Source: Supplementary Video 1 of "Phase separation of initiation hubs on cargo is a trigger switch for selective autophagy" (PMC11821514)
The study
The authors use budding yeast, purified proteins and human cells to study how autophagy proteins assemble on selective autophagy cargo, and how the strength of cargo-receptor binding affects this.

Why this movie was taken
It is one of twelve example time-lapses of living yeast grown to mid-log phase with 50 µM copper sulfate. Copper drives extra untagged Ape1, a cargo protein, giving larger Ape1 particles that can be seen by light microscopy; the cells also carry BFP-Ape1. Green is GFP-Atg11, a scaffold protein recruited to cargo through its receptor. Magenta is most likely Vac8-mCherry, a vacuole membrane protein, as in the matching figure legend, but the colours are not labelled in the frames, and it is unsure whether BFP-Ape1 is displayed. Single panel, no clock or scale bar. The methods give 20 s between frames for time-lapses used for kymographs, which probably applies here; many frames in the file are repeats.

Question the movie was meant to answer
How does the GFP-Atg11 signal at the Ape1 cargo behave over time, and does its behaviour differ between places?

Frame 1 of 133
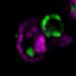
Budding yeast package the aminopeptidase Ape1 for delivery to the vacuole by selective autophagy. Ape1 assembles into a dense particle, the receptor Atg19 coats its surface, and Atg11 binds the receptor and gathers the machinery that starts an autophagosome membrane. Vac8 on the vacuole is known to help anchor this initiation site. Here, copper-driven Ape1 has probably made a particle too large to be enclosed readily, so its surface can be resolved and one can ask whether Atg11 stays mobile on the cargo or settles at particular places, such as the vacuole contact.

Atg11 is already on the cargo. GFP-Atg11 outlines a rounded, unlabelled core, presumably the Ape1 particle, as expected if it binds receptor on the surface and is excluded from the interior. The coat is uneven: strong arcs lie on the flank toward the main vacuole outline, at the base near the patches that are probably Vac8-mCherry, and on the outer face away from them, with thin stretches between. Atg11 is therefore clustered, but not only beside the vacuole. A separate compact Atg11 spot appears within the vacuole outline; it may be a smaller cargo in a membrane fold or above or below the vacuole. One frame cannot show which clusters are stable.

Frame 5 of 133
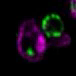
Atg11 keeps its overall pattern on the Ape1 particle while its finer distribution shifts. The flank toward the main vacuole and the base facing the probable Vac8 membrane remain rich in Atg11, and the opposite flank remains poor. On the outer face, the smooth arcs of the earlier frame now look like a string of small puncta, and the gap between the two basal patches is cleaner. This is what one would expect if receptor-bound Atg11 forms local clusters that exchange or drift on the surface, but this is probably a single 20 s step, and a small change in focus could also sharpen the arcs into dots.

The particle keeps its size and its place beside the vacuole, although the vacuole membrane changes shape slightly, which fits tethering without proving it. The separate Atg11 spot persists within the vacuole outline, so it is not a passing fluctuation. Longer tracking is needed to tell whether the basal clusters outlast those on the outer face.

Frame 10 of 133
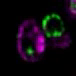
Atg11 clusters on the Ape1 particle hold their places while their internal makeup shifts. The puncta on the outer face and the strong flank toward the main vacuole sit almost where they were, so these are probably real clusters rather than the focus effect I allowed for earlier. At the base, the larger patch now resolves into two neighbouring maxima, and the opposite flank stays thin with faint spots. Local exchange or rearrangement of receptor-bound Atg11 could do this without the clusters travelling around the surface, and so far the basal clusters are no steadier than those on the outer face.

The most intense probable Vac8 signal stays on the main vacuole's side below the particle, not at the Atg11-rich flank. Vac8 is known to concentrate at nucleus–vacuole junctions, so that patch may be unrelated to cargo anchoring. The separate Atg11 spot persists, slightly dimmer and rounder, a change too small to call loss.

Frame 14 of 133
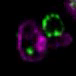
Atg11 condenses within both basal clusters of the Ape1 particle while the coat as a whole stays in place. At the base, the two neighbouring maxima of the larger focus become one dominant peak with a faint shoulder, and the smaller focus also tightens. Each peak brightens by about a third, but the total Atg11 at each site rises by only about 7%, so gathering of molecules already there fits better than new recruitment, with a slightly better focus as a possible contributor. The strong flank toward the main vacuole and the three outer puncta remain at nearly the same positions, and the opposite flank stays sparse. With the pattern holding over several steps, free mixing of the whole coat looks less likely, although molecules may still turn over inside each cluster.

The probable Vac8 membrane is more mobile than the cargo: its brightest patch broadens, and the lobe below the particle rounds up and moves nearer the base. The basal condensation happens in the same step, but one coincidence does not show that the membrane draws Atg11. The separate Atg11 spot is brighter again, so its earlier dimming was fluctuation in signal or focus rather than loss.

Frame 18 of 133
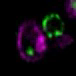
Atg11 is remodelling differently around the Ape1 particle: on the outer face, the punctum next to the vacuole-side flank loses its separate peak and joins the flank in a continuous arc, while the other two outer puncta persist. Material could have spread or exchanged between neighbouring sites, although a slight focus change could also blur them together. At the base, the smaller focus near the main vacuole becomes rounder and more isolated, and the larger one extends toward the sparse flank as its shoulder strengthens. The basal pair therefore stays discrete as part of the outer pattern blurs, a first hint of place-dependent behaviour but only one step.

The probable Vac8 lobe below the particle dims and loses its rounded outline, yet both basal foci remain. Their persistence apparently does not depend on that lobe's momentary shape, though contact out of plane is possible. The separate Atg11 spot only dims slightly, within its earlier fluctuation.

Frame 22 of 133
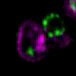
Atg11 on the vacuole-side flank draws in from a long arc to one compact focus, leaving a faint tail toward the base and a weak bridge to the outer face. The continuous arc of the last step was therefore transient. The tail loses about a third of its Atg11 and the outer end about a seventh while the centre gains almost nothing, so loss from the ends of the arc fits better than coalescence of receptor-bound Atg11 into the centre. The far outer punctum dims by about a third and the sparse flank's upper spot fades, while weak signal now reaches a little up that flank from the larger basal focus.

Both basal foci persist nearly undiminished, the smaller shifting only slightly toward the larger. This modestly strengthens the hint that basal Atg11 is more stable than the outer coat, but the flank focus is now just as compact, so clustering is not confined to the base. The probable Vac8 lobe beneath the cargo stays faint, again without loss of the basal foci. The separate Atg11 spot changes shape slightly but persists.

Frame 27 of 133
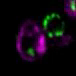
Atg11 clusters on the Ape1 particle reopen after their last contraction. On the vacuole-side flank, the compact focus lengthens again and the neighbouring outer punctum reappears as its own peak, so neither the merging nor the compaction was lasting. The larger basal focus splits into two close maxima, as it did earlier, while its faint extension up the sparse flank largely withdraws. Such reversals within one probable 20 s step suggest Atg11 redistributes or exchanges among neighbouring receptor-rich sites rather than building steadily toward one, although a slight focus shift could contribute.

This narrows my hint about basal stability: only the smaller basal focus, nearest the main vacuole, stays discrete and nearly fixed, whereas the larger one remodels as much as the outer coat. A vacuole-linked anchor might explain that, but no clear membrane contact is visible there. The probable Vac8 patch becomes a more continuous band without shifting this focus, and the separate Atg11 spot persists, slightly dimmer.

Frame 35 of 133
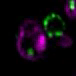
Atg11 keeps reshaping within a few fixed neighbourhoods on the Ape1 particle, with no net build-up at one site. On the outer face, the punctum next to the vacuole-side flank blurs into a continuous arc again, as it did once before, while the flank signal contracts. The crest punctum becomes more distinct and brightens over two steps, whereas the outermost one smears into an arc reaching onto the sparse flank. A faint spot on that flank strengthens briefly and weakens a step later. These changes suggest the outer coat is loosely clustered, with Atg11 exchanging between neighbouring receptor sites. The larger basal focus gathers its two maxima into one, then spreads into a short bar, without leaving its place.

The smaller basal focus qualifies my earlier note: its position holds, but it dims and softens before sharpening again. The separate Atg11 spot softened at the same time, so focus may contribute, and a stable location need not mean stably bound molecules.

The probable Vac8 lobe below the larger basal focus becomes rounder and fuller without a matching gain in Atg11, so the two still do not visibly track each other.

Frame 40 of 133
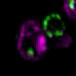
Atg11 continues to redistribute between neighbouring sites on the Ape1 particle without the overall pattern changing. On the outer face, the punctum beside the vacuole-side flank separates from the arc once more. The punctum at the crest dims while its neighbour toward the sparse flank brightens. Opposite changes at adjacent sites fit local exchange or short-range movement of receptor-bound Atg11 better than a uniform loss of signal, though a slight tilt or focus shift could mimic them. The sparse flank stays poor in Atg11, so this mixing apparently remains local.

The smaller basal focus stretches from a round spot into an oblique bar reaching toward the vacuole-side flank. It therefore remodels too, and my earlier description of it as nearly fixed holds only for its general location. The larger basal focus remains a bar, now with two maxima. The probable Vac8 lobe beneath it thins into a crescent, again without loss of basal Atg11. The separate Atg11 spot brightens slightly, within its usual fluctuation.

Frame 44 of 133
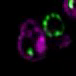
Atg11 thins at the smaller basal focus on the Ape1 particle, the site I had thought might be anchored to the vacuole. This focus loses about a fifth of its signal, and a faint bridge now joins it to the tail of the vacuole-side flank. The larger basal focus gathers from a two-peaked bar into one dominant peak with a weak shoulder. The separate Atg11 spot sharpens over the same interval, so a general loss of focus is an unlikely cause. Local exchange or spreading of receptor-bound Atg11 would fit, but a tilt of the particle remains possible.

The probable Vac8 membrane is now more continuous beside the cargo and runs close to the lower flank, where it was hard to trace before. Atg11 on the tail facing it rises by about a fifth in the same step. That could reflect capture near the membrane, but material spreading from the thinning focus next to it explains the rise equally well. On the outer face, the puncta are again separate and the crest punctum recovers relative to its neighbour, so its earlier dimming was reversible. The sparse flank carries only a thin, smoother line of Atg11.

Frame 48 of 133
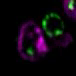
Atg11 holds its neighbourhoods on the Ape1 particle while the vacuole beside it reshapes, so the coat pattern again appears largely independent of momentary membrane shape. The brightest probable Vac8 patch changes from an oblong to a wedge, a smaller Vac8 spot near the vacuole-side flank becomes more distinct, and the membrane draws slightly away from the cargo's lower flank. Atg11 on that flank nevertheless persists as a slightly longer bar.

At the base, the larger Atg11 focus spreads toward the sparse flank, absorbing its shoulder, while the smaller one stays dim and linked to the flank tail, so its thinning has not yet reversed. The probable Vac8 lobe moves closer to the larger focus, but that focus spreads without gaining Atg11 overall, so its approach does not look like recruitment. On the outer face, the punctum beside the flank dims and the one toward the sparse flank smears into an arc. The separate Atg11 spot also dims and softens, so a focus change may contribute to this blurring.

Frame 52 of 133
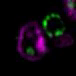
Atg11 condenses back into discrete clusters on the Ape1 particle, so the blurring and bridging of the last steps were reversible in shape. The smaller basal focus becomes compact again and its link to the vacuole-side flank weakens, but its total Atg11 falls a little further, so its earlier thinning has not been made good. The flank's centre brightens as its tail loses about a third of its signal, and on the outer face the smeared arc contracts while the punctum beside the flank strengthens. Loss of the thin coat between clusters would do this, with some local gathering of receptor-bound Atg11 at the puncta. The sparse flank loses signal along its middle and keeps only a weak spot nearer the base.

The separate Atg11 spot instead becomes dimmer and more diffuse as the ring sharpens. A focus shift could produce both if they lie at different depths.

The probable Vac8 lobe becomes rounder beneath the larger basal focus, which stays strong, so their recent approach still gives no sign of coupling. The small Vac8 spot by the flank fades as the flank's centre brightens and the nearer tail thins, so the two parts of the flank do not respond alike.

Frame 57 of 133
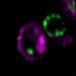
Atg11 on the Ape1 particle resolves further into discrete clusters. On the outer face, the three puncta beyond the vacuole-side flank focus now stand clearly apart. The larger basal focus again divides into two maxima at about the same places as in its earlier splits. That recurrence suggests two neighbouring receptor-rich sites between which Atg11 repeatedly redistributes, rather than one cluster that breaks up at random.

The smaller basal focus does the opposite, dimming and stretching into an oblique bar. The separate Atg11 spot becomes compact and bright over the same interval, so general defocus is an unlikely cause. Local loss or spreading of Atg11 fits better, though a tilt of the particle is possible. This site therefore keeps its location but not a steady amount of Atg11, which further weakens the idea of a specially stable anchor there.

The probable Vac8 lobe shrinks away from the base while the larger focus persists, so Atg11 retention there still shows no dependence on the visible lobe.

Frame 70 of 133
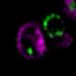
Atg11 briefly spreads over the sparse flank of the Ape1 particle, then withdraws. A thin, continuous line first joins the outermost punctum, which smears into it, to the base; one step later the line is almost gone and that punctum is compact again. The sparse flank can therefore apparently carry Atg11 but does not keep it, perhaps because weakly clustered Atg11–receptor complexes diffuse or detach there. The separate Atg11 spot dims as the line appears, so a focus shift may contribute. If real, the spread weakens my earlier view that exchange stays strictly local.

By contrast, the flank facing the vacuole and both basal sites hold Atg11 throughout. The larger basal focus fuses its two maxima into a bar, and the smaller one becomes compact again. The punctum beside the vacuole-side flank merges into the arc once more.

The probable Vac8 lobe shrinks, then swells toward the larger basal focus, without a clear gain in Atg11 there. Place-dependence so far looks like a difference in retention, not yet attributable to vacuole contact.

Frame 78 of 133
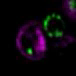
Atg11 again shifts between neighbouring sites on the outer face of the Ape1 particle. The crest punctum first brightens as the outermost one dims and smears onto the sparse flank; a step later the outermost punctum is compact and bright and the crest has weakened. This repeats an earlier see-saw between the two sites. The separate Atg11 spot changes little, so defocus is a weaker explanation than local exchange or short-range movement, though tilt remains possible. The sparse flank ends with only a faint line, still retaining little Atg11.

The vacuole-side flank lengthens from a focus into a bar. At the base, the smaller focus rounds up, while the larger one splits and gains a short bump toward the core. That bump is probably coat on a curved or tilted surface, since Atg11 has stayed out of the interior.

The probable Vac8 lobe flattens into a thin, faint band and the main Vac8 patch dims, yet both basal sites persist, so retention still does not follow visible membrane.

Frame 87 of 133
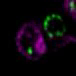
Atg11 shifts its balance between the two basal sites on the Ape1 particle. The larger focus weakens over two successive steps, mainly on its side toward the sparse flank, while the smaller one lengthens and brightens until it is the stronger. A faint Atg11 segment also appears on the lower sparse flank, so some material may have spread there from the weakening focus, though detachment or a slight tilt could also contribute. General bleaching or defocus is unlikely, since the smaller focus gains signal and the separate Atg11 spot stays bright, only narrowing. On the outer face, the outermost punctum smears toward the crest as the one beside the vacuole-side flank strengthens.

The probable Vac8 patch broadens and extends away from the cargo, and its upper end near the flank fades, yet Atg11 there remains a strong bar. I grouped the flank and both basal sites as equally retentive; the flank now looks the steadiest in amount, but still without visible dependence on Vac8 enrichment.

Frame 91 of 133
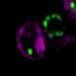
Atg11 partly reverses its recent shift between the two basal sites on the Ape1 particle: the larger focus returns as a two-peaked bar, while the smaller one dims and becomes the weaker again. The larger focus regains only about a third of what it had lost, so much of that drop has not come back. The faint segment on the lower sparse flank nearly disappears in the same step. Some Atg11 could have been recaptured by the larger cluster as material on the flank detached or moved back, although a small tilt of the particle could produce the same pattern. The separate Atg11 spot stays bright and only rounds up, so general defocus is unlikely.

The vacuole-side flank contracts from a bar to a compact focus and loses most of its tail toward the base. Its peak stays strong, so my view of it as steadiest in amount applies to its centre and not its ends. On the outer face, the outermost punctum and the crest join in an arc.

The probable Vac8 membrane becomes more continuous next to the flank just as Atg11 there contracts, so the two again show no simple coupling.

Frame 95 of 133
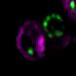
Atg11 reorganises in different ways around the Ape1 particle. On the outer face, the arc joining the crest and outermost punctum resolves into separate puncta at their former sites, so that merger was also transient. At the base, the larger focus loses its two clear peaks and becomes a broader, dimmer patch that bulges toward the core, as it did once before. That recurrence fits coat on a curved or slightly tilted surface, although local spreading of receptor-bound Atg11 is possible. The smaller basal focus lengthens and recovers a little, and weak signal returns to the tail of the vacuole-side flank, whose centre stays compact and strong.

The separate Atg11 spot dims and softens, so focus may contribute, but the sharper outer puncta argue against uniform defocus.

The probable Vac8 patch narrows and brightens, perhaps because the membrane turned more edge-on or Vac8 concentrated there. The membrane beside the flank fades, yet Atg11 persists, again without visible coupling.

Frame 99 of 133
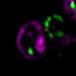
Atg11 on the outer face of the Ape1 particle regroups into two arcs. The punctum beside the vacuole-side flank joins the flank focus, while the crest and outermost puncta merge again, leaving a clear gap between the two pairs. Both mergers have come and gone before, so receptor-bound Atg11 probably redistributes among neighbouring sites without crossing this gap freely. At the base, the larger focus dims and narrows, while the smaller one holds as an oblique bar. The flank's tail toward the base gathers into a faint spot of its own. The separate Atg11 spot stays bright, so bleaching or general defocus is unlikely, though tilt could contribute.

The cargo's vacuole-side coat shifts slightly away from the vacuole as the nearby probable Vac8 membrane brightens and bulges the same way. The vacuole may be nudging the cargo, or both may be moving together. Atg11 spreads along the flank without obviously gaining there, so membrane proximity still does not clearly predict its accumulation.

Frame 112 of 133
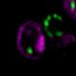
Atg11 on the outer face of the Ape1 particle gathers back into separate puncta: the crest–outermost arc resolves first into two well-spaced spots, which then draw closer again without fully merging. Atg11 is probably still redistributing among the same few receptor-rich sites.

On the vacuole-side flank, the faint tail spot first joins the main focus as a bar, then thins to a weak line running into the smaller basal focus, which brightens and then dims. The flank's centre stays strong throughout, again the best-retained part of the coat. The larger basal focus becomes more compact but slightly weaker, while the sparse flank stays nearly empty across these steps, strengthening the case for poor retention there. The separate Atg11 spot stays compact but loses nearly a fifth of its total signal, so bleaching may be taking a share from every site, and only the differences between sites speak for retention.

The probable Vac8 bulge beside the flank fades and only partly returns, yet the cargo hardly shifts back, giving my nudging idea little support. The lobe below the cargo becomes fuller as the nearby basal focus tightens, but without a clear gain in Atg11.

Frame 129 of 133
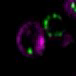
Atg11 is lost quickly from the sparse flank of the Ape1 particle but held on the vacuole-side flank, so retention again differs with place. A faint spot appears midway along the sparse flank and is gone one step later. The outermost punctum smears in that direction while the crest dims, then partly regathers as the crest recovers.

On the vacuole-side flank, a tail spot forms below the main focus and fuses with it into a strong bar, while the neighbouring outer punctum loses over a quarter of its signal. The flank's total does not rise, so this looks like reshaping within the flank and loss next to it, not Atg11 gathering from the adjacent coat; a slight tilt could contribute. At the base, the smaller focus compacts, and the larger first brightens, then dims and flattens. The separate Atg11 spot does not fade over these steps. Since the first frame, however, the ring has lost about half its Atg11 signal and the probable Vac8 about a third, so bleaching probably contributes to the overall dimming, though it cannot alone explain why sites fade by different amounts.

The probable Vac8 patch broadens, then concentrates, and the lobe below shrinks, without a consistent Atg11 response. Throughout, the movie supports Atg11 remodelling between lasting sites, with the vacuole-side flank most retentive; it does not show that vacuole contact causes this.

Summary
Yeast deliver Ape1 to the vacuole by selective autophagy. Receptor on the cargo surface recruits Atg11, which is known to gather the machinery that builds the autophagosome. No clock is shown; the 133 frames hold 31 distinct images, probably 20 s apart, so about 10 min.

At frame 1, Atg11 already coats the Ape1 particle unevenly, rich on the vacuole-side flank, base and outer face and poor on the opposite flank. By frame 22 it forms discrete clusters, which merge, split and re-form near the same sites to the end, suggesting local exchange or short-range movement of receptor-bound Atg11. The sparse flank briefly gains a line of Atg11 at frame 61, gone one step later. Over frames 78–87 the larger basal focus loses about 40% of its signal and regains only about a third of that by frame 91; it stays weaker relative to the flank afterwards. Meanwhile the whole ring dims steadily, ending at about half its starting signal. Atg11 thus ends less evenly spread, with the sparse flank nearly empty and the vacuole-side flank strongest. No enclosure or delivery of the cargo is visible.

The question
Partly. Atg11 is dynamic within lasting neighbourhoods, and its behaviour differs with place. From the first to the last minute, the vacuole-side flank loses about 35% of its Atg11, the outer puncta about 45%, the two basal foci just over half, and the sparse flank about 70%. Probable Vac8 and the separate Atg11 spot each lose about 30%, so the flank's decline could be mostly bleaching, whereas the base and sparse flank lose more than that. The flank's centre also fluctuates least from step to step. The most retentive side faces the vacuole, which fits stabilisation there, since Vac8 is known to recruit cargo through Atg11 (PMC8664900). However, the visible membrane comes closest to the flank's tail, not to its strongest centre, and Atg11 changes do not reliably follow membrane changes. No Atg11 focus on this particle overlaps bright Vac8, as one does throughout another example from the same study (Supplementary Video 3). Contact is therefore unresolved in this plane, the Vac8 label is inferred, and tilt or focus could explain some changes. Intensity alone cannot distinguish bound from exchanging molecules.

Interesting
1. Clusters return to similar positions, and the sparse flank keeps its orientation. The particle may be solid or tethered, with receptor-rich patches fixed on it. Moderate confidence; co-image Atg19 and bleach marks on Ape1 to test rotation and receptor pattern.

2. The ring loses about half its Atg11 signal, more than the separate spot or probable Vac8. The spot looks brighter at its peak only because it becomes more compact; its total falls. Bleaching probably explains a large part of the dimming, and Atg11 may also slowly leave less retentive sites. Low to moderate confidence, because depth could differ and the two labels may bleach at different rates. Measure total Atg11 in three-dimensional stacks with a bleaching control, and compare local recovery after bleaching in normal and *vac8Δ* cells.

3. The separate Atg11 spot stays inside the main vacuole outline, near its lower membrane, throughout. It may be a smaller cargo held at a membrane fold or above or below the vacuole, since delivery into the lumen should lead to breakdown. High confidence that it is persistent, low on its identity. Image Ape1, Atg19 and Atg8 with it in three dimensions.

